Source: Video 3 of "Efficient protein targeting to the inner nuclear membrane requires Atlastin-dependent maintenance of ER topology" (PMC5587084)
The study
The authors ask how newly made membrane proteins travel from the endoplasmic reticulum (ER) to the inner nuclear membrane in cultured human cells, and whether Atlastins, membrane-bound GTPases of the ER, play a part in this.

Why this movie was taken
It is the RFP-alone control in a set of live-cell movies comparing cells that overexpress a cytoplasmic Atlastin 2 fragment fused to RFP, a point mutant of that fragment fused to RFP, or RFP alone. The cells are living U2OS cells co-expressing GFP-KDEL, a soluble GFP targeted to the ER lumen, and RFP. The single greyscale panel shows an ER network; bright signal is taken to be GFP-KDEL, and RFP is not shown separately. Spinning disk microscope, one image per second for 1 min; the printed clock runs from 0 s to 60 s. The field is 10 × 10 µm. The file holds many repeated frames. The frames alone would not separate this movie from the other control movies; the file name does.

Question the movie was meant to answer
How does the ER network behave over one minute in control cells expressing RFP alone?

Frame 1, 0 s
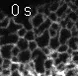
The peripheral ER of this living U2OS cell forms one branching network, its lumen filled by soluble GFP-KDEL. Slender tubules meet mostly at three-way junctions and enclose polygons of cytoplasm a micron or two wide. Toward one side the lumenal signal is brighter and the meshes smaller, so more ER volume is packed there, as dense tubules, small sheets or both; this is probably the side nearer the cell centre. On the opposite side the network thins out, probably toward the cell edge. A faint stub reaching into one elongated gap may be a free tubule end, though one frame cannot say whether it is growing or retracting.

From other work, reticulons and related proteins curve the tubules, motors and microtubules pull out new ones, and Atlastins on apposed membranes dimerise using GTP and fuse them into junctions. A cytoplasmic Atlastin fragment can block this by engaging the endogenous protein. Because the ER is continuous with the outer nuclear membrane, its connectivity could affect how readily new membrane proteins reach the inner one.

RFP alone should leave fusion intact, so this cell sets the baseline. At 0 s its network is well branched and largely closed into polygons; its dynamics remain to be seen.

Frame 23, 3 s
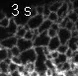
The peripheral ER is remodelling within seconds while remaining a connected network. By 1 s a tubule spans the open gap toward the thinner side, over 2 µm long and running to the limit of the view, and at 3 s it still divides the gap, though more dimly. Growing ER tubules advance at about 1 µm/s in other cells (PMC11494354), so tip growth and Atlastin-type fusion within one second could account for only part of it. An existing strand probably slid in or entered the focal plane; a faint stub already lay in this gap at 0 s.

Meshes are also being lost. Near the middle of the network, one small polygon narrows to a sliver by 2 s and is no longer distinct at 3 s, where its tubules converge on one junction. This looks like ring closure, with junctions sliding together, probably under membrane tension that shortens tubules. Beside it, the wall of the elongated gap shifts about half a micron to where the free stub lay. The stub is gone, either retracted or absorbed into that wall.

The brighter, denser ER also shifts, but keeps its compact organisation. Gain and loss of meshes together fit a control cell with working fusion.

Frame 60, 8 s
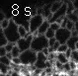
The network keeps splitting meshes and losing them, so it turns over without thinning. In the middle of the field, a tubule at 4 s cuts a small mesh from the largest central polygon. This mesh then shrinks and has nearly gone by 8 s, its walls converging into a junction cluster while the polygon below rounds up. That supports ring closure driven by membrane tension.

Beside it, toward the dense ER, a faint loop appears inside a polygon at 4 s and sharpens by 7–8 s into tubules that split it. A faint beginning with no clear attachment suggests they may have dropped in from another focal plane rather than grown across; junctions with the walls imply fusion but do not show it.

Opening also occurs: by 7 s the wall between two neighbouring meshes is lost, leaving one notched polygon. In the dense ER, small meshes blur into haze, probably tightly packed tubules or small sheets.

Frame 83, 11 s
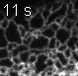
The network breaks open and recloses within about two seconds, so its tubules rearrange fast enough to repair gaps. By 9 s the tubule flooring the large central polygon is interrupted, leaving a loose end beside the opening. At 10 s a long tubule spans that gap to the denser ER, and by 11 s it lies nearly straight as the new floor. To bridge by growth, the loose end would have had to extend about 1.5 µm in one second, rather faster than the 1 µm/s or so reported for growing ER tubules in other cells (PMC11494354). A tubule swinging in sideways or from another focal plane is therefore at least as likely as extension and fusion, with tension then straightening it.

The polygon below is split by a small ring that appears by 9 s and persists. Toward the thin side, a mesh next to the junction cluster flattens to a sliver by 10 s and is no longer distinct at 11 s, while its neighbour widens, again fitting ring closure.

At the margin of the dense ER, haze resolves into small meshes, favouring packed tubules over a continuous sheet there.

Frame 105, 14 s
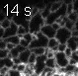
The network subdivides its largest open mesh within about two seconds, as a long tubule forms across the tall polygon on the side away from the two meshes followed earlier. Its side wall is continuous at 12 s, but by 13 s ends as a loose stub, while a diffuse band of ER crosses below. By 14 s a nearly straight tubule almost 4 µm long runs from beyond that polygon to the central junction cluster, and the stub now meets it. Existing tubules probably slid in sideways, fused and were pulled straight by tension. Entry from another focal plane could give the same picture, but growth alone would be too fast, since growing ER tubules advance at about 1 µm/s in other cells (PMC11494354).

The cluster meanwhile loses much of its arm toward the neighbouring meshes, one of which widens and rounds. Toward the dense ER, a slit-like mesh disappears as its neighbour broadens, again consistent with ring closure. The floor tubule restored by 11 s persists, so that repair was stable, at least for these three seconds.

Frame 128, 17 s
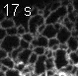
The network is coarsening in some places while subdividing in others, so junctions keep turning over without the network falling apart. Under the long tubule formed by 14 s, the small ring is lost by 15 s and the mesh grows into an open polygon over 2 µm wide. The tubule bends into that polygon's roof, probably because tension from newly attached side tubules pulls it out of line.

Next to it, a stub projecting into a mesh at 14 s is replaced by 16 s by a tubule separating two closed meshes, and this straightens by 17 s. Tip extension and fusion, the Atlastin-type step, is the likeliest reading, because the stub was already pointing across the gap.

Opening is visible too: the wall between two large meshes on the other side of the cluster ends as a stub at 16–17 s, though part may have left focus. In the denser ER, one oval mesh shrinks to a small gap as its neighbours widen, fitting ring closure, and lumenal signal gathers nearby, probably as tubules pack together.

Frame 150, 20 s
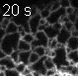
The network is mostly sliding its existing junctions in this interval, so meshes change shape with few clear breaks. In the middle of the field, the wall of a tall gap bordering the dense ER swings from steep to oblique. By 20 s it forms a straight tubule over 2 µm long, its neighbouring mesh has widened and the gap has become triangular. The wall's inner attachment probably slid along the ER, with tension pulling the tubule taut; detachment and refusion between frames cannot be excluded.

Toward the thin side, a junction shifts outward by more than half a micron, enlarging one mesh at another's expense. An elongated loop nearby gives way by 20 s to a small ring and a gap beneath it, probably through a new cross-link or a tubule entering focus.

Just outside the dense ER, small meshes contract into a brighter cluster, again fitting ring closure. Not every gap heals quickly: the stub between the two large meshes persists without visibly bridging them.

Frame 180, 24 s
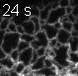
The network repairs a broken wall while redistributing cytoplasm between neighbouring meshes. The stub left between the two large meshes since 16 s rejoins the facing ER: a thin strand bends toward it at 21 s, and from 22 s a continuous wall separates the two meshes again. The strand and stub probably met and fused, the Atlastin-type step in other work, although part of the wall could have returned to focus.

Toward the thin side, a tall polygon narrows to a curved sliver by 24 s as its side wall bows inward, most sharply after 22 s, while the space on the wall's other side rounds out. So rapid a bend in a previously straight wall probably reflects local loss of tension or a pull on its junctions. In the middle, another wall slides sideways by almost half a micron, leaving one mesh a slit and its neighbour a broad oval.

Beside the dense ER, a thin tubule appears faintly at 21–22 s and by 23–24 s cuts across the corner of the large gap. It may have grown and fused, peeled away from the adjacent strand or entered focus. By contrast, a different short stub projects into the central mesh from about 20 s and only lengthens briefly at 23 s, so some free ends last several seconds even in this control cell.

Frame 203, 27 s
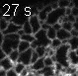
The network reverses some of its recent shape changes, so a mesh that narrows is not bound to close. Toward the thin side, the bowed wall straightens between 24 and 26 s and the sliver beside it reopens to about 1 µm wide, probably because tension returned to its tubules. The slit in the middle also widens, so its narrowing did not commit it to ring closure.

Other meshes do change partners. Next to the reopened sliver, a small ring collapses into a bright knot by 25 s. By 26–27 s its place is taken by a longer polygon and a new wall along the neighbouring mesh, consistent with junction sliding or fusion. Near the centre, a hooked tubule at 25 s becomes a partition, leaving a narrower oval with a small mesh beyond it.

Beside the dense ER, a cluster blurs to haze at 26 s but resolves into small meshes at 27 s, again favouring packed tubules, though part of this may be focus. The corner tubule persists, and the central stub still has not bridged its mesh.

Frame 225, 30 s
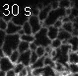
The network is spreading out part of its tightly packed ER. The knobbly wall on the denser side of the large gap shows tiny holes at 28 s and is largely a single straight tubule by 30 s, with a small loop left at one end. So that thick stretch was at least partly crowded tubules, which probably merged, slid apart or left focus. Across the gap, closely spaced strands become one clear oval ring by 30 s, and inside the dense ER a mesh over 2 µm long opens.

A small flattened mesh above the central polygon disappears by 29 s, and the polygon extends toward that junction, consistent with ring closure or junction sliding. The adjoining oval mesh widens, while the neighbour beyond it becomes hazy.

The long-lived central stub shortens and has nearly gone by 30 s without visibly bridging the mesh. It probably retracted or was absorbed into the adjoining wall, so even with fusion presumably intact, not every free end makes a new junction.

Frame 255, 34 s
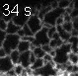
The network sends out a free tubule that fails to bridge a gap and withdraws. At 31 s a thin process about 1.5 µm long reaches from a bright junction into the large gap beside the dense ER; it is roughly half as long at 32 s and gone by 33 s. It probably lost its microtubule or motor pull before fusing and recoiled under membrane tension, though a tubule swinging through focus could look similar. The straight wall opposite, seen at 30 s, crumples into bright clumps and small meshes, so its spreading was reversible.

Toward the thin side, the wall between two tall meshes pulls straight by 33 s as its junction slides along a taut diagonal tubule; one mesh widens and its oval neighbour becomes a triangle. Near the centre, a broad oval is subdivided from 32 s while its outer wall shifts into a longer tubule, consistent with sliding and probably fusion. The network overall stays connected.

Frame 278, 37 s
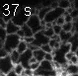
The network clears a small tangle and rebuilds it as simpler junctions, exchanging walls between meshes within about three seconds. Toward the dense ER, a web of short tubules at 34 s gives way by 35 s to one smooth arch and a bright knot. At 36 s the arch meets the floor of the polygon beside it, and by 37 s they share a junction. Tension probably pulled excess tubules into neighbouring ones, with fusion stabilising the contact, although a crossing of unfused tubules could look similar at first.

Nearby, a straight wall that still bounds a slit at 36 s is gone by 37 s, so the adjoining tall mesh widens; it probably slid into the opposite wall, or broke.

Toward the thin side, the wall between two tall meshes bows, straightens and bows again, so the tautness seen at 33 s was brief. At the dense ER margin, clumps resolve into small rings and a hooked tubule, again favouring packed tubules.

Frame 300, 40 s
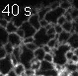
The network slides one wall sideways and collapses a neighbouring mesh, so cytoplasm passes between polygons within about three seconds. Near the centre, the wall between two meshes bulges outward at 38 s and lies nearly straight in its new position by 40 s. One mesh broadens and its neighbour narrows, probably because both wall junctions slid along adjoining tubules; part of the wall is indistinct at 38 s, so breakage and refusion remain possible. At the inner corner of the broadened mesh, a thick knot resolves into a clearer junction.

Just below the junction cluster, a distinct mesh shrinks at 39 s and becomes a narrow bundle of strands by 40 s, consistent with ring closure, while the space beneath extends toward the cluster.

The arch and floor that met by 37 s stay joined as the mesh beside them opens, which favours real fusion over a crossing. The arch's outer limb is remodelled, however, and a bright tangle returns next to it. The hooked tubule folds into clumps at the dense margin.

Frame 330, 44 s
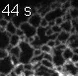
The network packs more membrane around the gap beside the dense ER while opening meshes elsewhere. On the gap's inner side, fuzzy strands become an evenly filled triangular patch about half a micron wide, present from 42 s and clear at 44 s. This is probably a small sheet at a junction, though tubules too close to resolve could look the same. Opposite, two small rings give way to one larger mesh that bulges into the gap by 42 s, and by 44 s a thin tubule cuts across the gap's end.

The nearby bright tangle loosens at 41 s into nested, arched tubules that divide the open triangular mesh; they probably unfolded from it, or some entered focus.

Toward the centre, the wall between a flat mesh and the large central polygon fragments at 41 s and is lost by 42 s, so it probably broke or left focus. A hooked free end under 1 µm long hangs into the same polygon at 44 s, but from a junction on another side, so it need not be the broken wall's remnant. The narrow bundle below the cluster becomes one clear wall, and the mesh beside it expands, so that crowding was brief.

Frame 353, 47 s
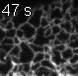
The network converts crowded membrane back into tubules and closes another ring. The triangular patch beside the large gap shrinks at 45 s and becomes small meshes and strands by 46–47 s, so it was a short-lived sheet or, as the small holes now suggest, at least partly packed tubules. About 2 µm away, at the rim of the large polygon below the cluster, a small ring contracts at 45 s, collapses into a bright junction by 46 s and leaves one clean three-way junction at 47 s. This is among the clearest ring closures so far, and the mesh beneath widens as it happens.

Away from the gap, beyond the junction cluster, tubules faint at 46 s cross a large open mesh by 47 s, by growth, sliding or entry into focus. Just below, an oblique tubule that ran on to the limit of the view at 45–46 s now ends in a bright tip about 2 µm from its junction; it probably detached from the ER beyond and recoiled a little, though its outer part may have left focus.

The hooked end in the central mesh disappears by 47 s without bridging it, probably retracted or absorbed.

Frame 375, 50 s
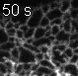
The network closes several open spaces in this interval, yet its loose tubule stays free. The oblique tubule's bright tip hardly moves after 47 s, while its base slides by 48–49 s roughly 0.7 µm down a side branch that already joined this tubule to the dense margin. The branch is left as the outer wall of a small closed mesh beside the large polygon below the cluster, and the free end is left as a bright strand projecting from the dense margin, clear at 50 s. Tension shortening the branch would slide the junction this way, so no new fusion is needed to explain the closed mesh; a tubule that broke while another entered focus could look similar.

Nearer the centre, an irregular open mesh is partitioned from 48 s, and by 50 s a continuous tubule over 2 µm long bounds its lower side. A neighbouring polygon is split only between 49 and 50 s as its roof descends and the tall mesh above expands, consistent with junction sliding plus a new cross-link, or a tubule entering focus.

Toward the thin side, frayed strands resolve into an X by 50 s, either a four-way junction or unfused crossing tubules.

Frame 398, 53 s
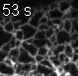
The network collapses small meshes around the central junction cluster into simpler hubs, and its long tubules pull outward from them. On the cluster's outer side, two small meshes lose their walls by 51 s, leaving a hazy bright patch. By 53 s that patch has tightened into a compact junction, with a taut tubule over 2 µm long running from it, and the open space outside has moved inward. This fits ring closure followed by tension shortening the excess tubules, though some of the haze may be focus.

Below the hub, the slanting roof of the large polygon swings inward, with its outer junction moving about half a micron. The slit above becomes a broad mesh, probably because that junction slid.

New walls are not always lasting. The tubule that closed a mesh by 50 s is interrupted at 51 s and gone at 52 s, merging two spaces, and only a faint line crosses there at 53 s. Nearby, the wall between two other meshes disappears by 51 s. At the dense margin, by contrast, the free tip meets the neighbouring tubule by 52–53 s and closes a small ring, probably by fusing there. The X toward the thin side comes apart, probably as crossing tubules slid away or as a four-way junction split.

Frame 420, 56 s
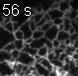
The network loosens its tight central hub and turns a patch of small meshes into open polygons. The hub that was compact at 53 s spreads between 55 and 56 s as its bright node fades and the small mesh beside it rounds out to about 1 µm. Its arms probably slid apart, though the oblique wall from it also turns faint and beaded at 56 s, so breakage or focus may contribute.

Toward the dense ER, small meshes and loops give way by 55 s to one clear polygon nearly 2 µm long, consistent with ring closure and wall sliding. The faint line seen at 53 s is a distinct wall by 54 s and persists, so the merger I reported was brief, or the wall had only left focus.

Toward the thin side, kinked outer walls line up by 56 s into a nearly straight tubule about 3 µm long, probably under tension. At the dense margin, a bright ring at 55 s fills into a triangular patch, a small sheet or packed tubules.

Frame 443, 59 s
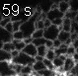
The network repairs an interrupted wall within about a second and keeps remodelling around it. Just below the central hub, separated bright spots and a blunt end at 56 s are replaced by a continuous tubule by 57 s, joining the hub to a neighbouring junction. The tubule probably extended and fused, the Atlastin-type step, or slid or came into focus. It persists, and by 58-59 s its kinked middle has moved outward while the mesh beneath becomes a rounded polygon about 1.5 µm across, fitting junction sliding under tension.

Toward the thin side, a small mesh merges with its tall neighbour by 57 s, and the combined space becomes over 2 µm long. At the dense margin, clumped strands open by 59 s into two clear meshes about 1 µm wide, again favouring packed tubules there.

After nearly a minute, this control network has exchanged many of its walls yet remains connected and polygonal. That fits working fusion, although Atlastin activity is not measured here.

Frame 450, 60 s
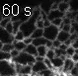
The network ends the minute still sliding junctions and completing walls. Toward the thin side, a three-way junction moves almost half a micron along its tubules within this second, drawing a flat, rounded mesh into a narrower, roughly triangular one. The bent, thickened wall across the neighbouring tall space becomes a thin, straight oblique tubule, consistent with tension taking up slack.

Farther along, a slit between two parallel tubules is no longer distinct and a bright clump lies there, probably ring closure. Beside it, frayed strands give way to a straight tubule over 2 µm long, by sliding, merging or entering focus. A partial wall between two meshes becomes a continuous arc, consistent with extension and fusion, although focus could also reveal it.

Over 60 s, this RFP-alone cell has changed its mesh pattern extensively while staying connected and polygonal. That is the baseline for comparison with the Atlastin-fragment cells; this movie alone cannot show which changes depended on Atlastin.

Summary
The peripheral ER of this U2OS cell is one connected network of tubules, filled by lumenal GFP-KDEL, that keeps its polygonal form while continually exchanging walls. From other work, motors and microtubules extend tubules, Atlastins fuse them into junctions, and membrane tension slides junctions and closes rings (PMC11494354, PMC5021524).

New walls appear throughout: a tubule spans an open gap by 1 s, and another almost 4 µm long divides a large mesh at 13–14 s, both too fast for tip growth alone at the roughly 1 µm/s known from other cells. Interrupted walls are restored after one to six seconds (9–10 s, 16–22 s, 56–57 s). Meshes are also lost, as when a small ring collapses into a three-way junction at 45–47 s. Some walls disappear, some free ends retract, and some narrowed meshes reopen (24–27 s). The denser ER, probably nearer the cell centre, alternates between clumps and small meshes and loses about a quarter of its lumenal signal, mostly between 9 and 33 s. The outer network does not dim, so bleaching alone is unlikely; lumen may have spread out or left the focal plane or field. By 60 s meshes overlap those at 0 s no more than chance, yet the network is still closed and branched.

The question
In this control cell the ER remains a connected network, mostly of three-way junctions, while its meshes form, slide, merge and close within seconds. The frames at 0, 17, 34, 47 and 60 s show both the lasting organisation and the changed pattern; 9–11, 16–22 and 45–47 s show two repairs and a ring closure.

The movie answers the question clearly for this field, but only partly for control cells in general: it shows one 10 µm region of one cell, without the RFP signal. Frames one second apart correlate at about 0.83 here and 0.82 in the study's point-mutant movie, but 0.97 in its Atlastin-fragment movie, so this field behaves as an active baseline; that is one cell each. In one focal plane at one image per second, fusion cannot always be told from sliding or focus change. Atlastin dependence and protein delivery to the inner nuclear membrane are not tested.

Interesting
1. Free ends have mixed fates. A stub left by a broken wall at 16 s rejoins the facing ER by 22 s, but another in the central mesh, clear from about 20 s, is nearly gone by 30 s without bridging, and a process about 1.5 µm long withdraws at 31–33 s. A tip freed at 47 s closes a small ring only by 52–53 s. Contact or microtubule support may limit junction formation even when fusion is available; withdrawal of growing tubules is also known in COS-7 cells (PMC11494354). Moderately sure; test with fast volumetric imaging of ER, microtubules and tagged Atlastin.

2. Dense ER repeatedly resolves into small meshes. Clumps open at 27, 37 and 59 s, and a triangular patch becomes strands at 44–47 s. Some apparent sheets may be crowded tubules, as super-resolution has shown elsewhere, though real sheets can also carry holes (PMC6314542). Fairly sure for the margin, less so deeper in; test with super-resolution imaging or correlative electron microscopy.

3. Mesh narrowing can reverse. A wall bows and its mesh becomes a sliver by 24 s, then reopens by 26–27 s. Local tension may fluctuate as attachments engage and release. The reversal is clear but its cause is a guess; test with laser cutting of tubules, a membrane-tension probe, or microtubule depolymerisation.

